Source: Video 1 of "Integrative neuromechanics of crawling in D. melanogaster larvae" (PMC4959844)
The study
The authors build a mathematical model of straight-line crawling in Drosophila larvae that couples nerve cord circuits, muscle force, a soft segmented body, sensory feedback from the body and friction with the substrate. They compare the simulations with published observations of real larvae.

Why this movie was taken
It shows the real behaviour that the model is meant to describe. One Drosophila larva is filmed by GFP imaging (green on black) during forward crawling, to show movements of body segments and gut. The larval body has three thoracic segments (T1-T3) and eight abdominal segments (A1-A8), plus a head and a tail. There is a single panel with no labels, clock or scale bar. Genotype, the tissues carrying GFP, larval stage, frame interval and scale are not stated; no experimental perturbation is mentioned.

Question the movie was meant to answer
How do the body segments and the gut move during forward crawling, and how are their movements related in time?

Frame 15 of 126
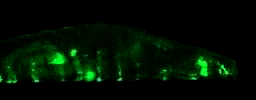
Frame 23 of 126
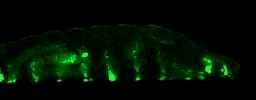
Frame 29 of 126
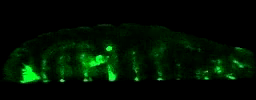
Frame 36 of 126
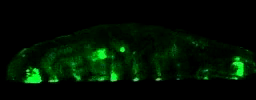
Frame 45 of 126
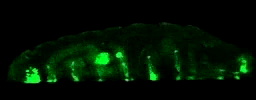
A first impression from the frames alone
Internal bodies recoil rearward as each wave passes while the tail, where visible, stays planted. In five successive waves (about frames 12-17, 33-41, 56-60, 74-79, 98-102) the bodies slip back by about a third to two-thirds of a segment. The larger rear body usually starts first, the same order as the wave. The visceral cycle is therefore a long forward slide with a partial return, not a simple step. Local squeezing of gut and fluid into relaxing segments is one inferred cause; elastic return of a stretched gut is the other.

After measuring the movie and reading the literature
Maggot gut slips backward as each wave passes
In one crawling fruit fly larva, in five of five waves, labelled internal structures slid forward about two segments and then slipped back about half a segment as the contraction wave passed them, with the tail planted in all four waves where it could be seen.

What is missing comes first. The test that would name the cause, blocking contraction in a few segments or measuring pressure, cannot be made from this movie. It is one larva in side view, with unidentified organs and unknown frame rate and scale, and the paper's other movies are simulations without a gut.

A fly larva crawls in two phases: gut, head and tail go forward together (the visceral piston), then a wave of wall contraction runs from tail to head. The source paper describes this forward gut movement, but no return in the passages read or in Figs 1-6.

The movie shows a return in 5 of 5 waves. The large internal body slides forward 49-57 px, about two segments, then goes back 10-15 px, about half a segment; its net advance of 38-45 px is close to the tail's stride. The small body in front goes back 9-15 px, also in 5 of 5. The tail moves no more than 2 px meanwhile in the 4 waves where it is in view. The dorsal wall moves forward at the wave, which rules out camera drift. Ventral wall spots settle back too, but only 2-5 px and later.

The first reader left squeeze and elastic return open. Timing partly separates them. A third structure about 70 px further forward recoils 3.6-5.8 frames after the large body in 3 of 3 waves, while the wall wave takes 5.4-6.9 frames over that distance. This argues against one spring releasing the whole gut when the tail plants. The large body's recoil also follows the local wave by 0.48 +/- 0.19 frames (n=5), against 5.15 +/- 0.86 after tail planting (n=4).

Several measurements go against a purely local squeeze. The recoil outruns the wall wave in 3 of 3 waves, and the third structure moves 0.9-1.5 frames before its local wave. With the lowest ventral band the wave lag scatters 1.3-1.5 frames, no better than tail timing, although that band fails as a detector. The path dips by 4-8 px, so some of it is an arc as segments lift and land. That the rear body starts first is weak: peaks tie in 2 of 3 waves.

My reading is counterflow at the wave, at about 55%, with local elastic return the main rival. Only the movement and its order are seen; the force is inferred. The nearest opened paper is the source itself; what is left as new is the return stroke and its forward delay. Heckscher 2012 and Simon 2010 could not be read, so novelty is uncertain. Some return is mechanically expected, so interest is moderate.

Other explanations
1. Elastic return of a gut stretched in the piston phase, about 30% alone or as a contributor. For: gut overshoots net stride by 10-15 px and returns in 5 of 5 waves; recoil travels somewhat faster than the wall wave (3 of 3). Against: a whole-gut spring released by tail planting predicts near-simultaneous recoil, but it is 3.6-5.8 frames later further forward (3 of 3). Springs released segment by segment, or a slow elastic signal along the gut, are not excluded.
2. Passive tilt or rotation as the segment lifts and lands, about 10%. For: downward part 4-8 px; large body changes shape. Against: three separate structures move back 6-15 px; the compact small body stays a spot.
3. Focus or brightness shift, under 5%: bright area of the large body changes inconsistently between waves.
4. Bodies only follow wall settling, under 5%: wall slip is 2-5 px and peaks 3-5 frames after the wave.
5. Camera drift or splice: excluded by planted tail and forward-moving dorsal wall.

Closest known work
Nearest opened: PMC4959844 (passages and Figs 1-6): visceral piston, forward gut movement with head and tail. New beyond it: the measured return stroke and its forward delay.
PMC6636753 (opened passages): incompressible coelomic fluid modelled as fixed body length, giving head-tail 'visceral pistoning'; no gut track or rearward slip in them.
PMC10409504 (opened passages): centre of mass moves mainly in the piston phase; no gut recoil in them.
PMC9199175 (opened passages): piston and wave phases as a boundary condition; wall only.
PMC11265794 (opened passages): ventral planting and ground forces; no gut track in them.
PMC6624193 (opened passages): gut signal excluded.
PMC3616270, PMC10075400 (opened; no match for gut or piston words).
Heckscher 2012 and Simon 2010, the likeliest prior reports, were not returned by the searches and were NOT read.

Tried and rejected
Automatic tracking of the small body failed after frame 70 (jumped to the large body); discarded and re-tracked. First windows for the third structure in waves 2-3 were wrong (amplitude 0), as was the pooled lag; replaced in a check. The wave-1 tail shift in a check is a mis-detection (tail off frame). The lowest ventral band failed as a wave detector, and under it wave locking is no tighter than tail locking. Block-matched internal velocity mixes wall stripes with gut: its mean stays positive and at most 39% of values are negative near the wave, so it does not by itself show recoil.

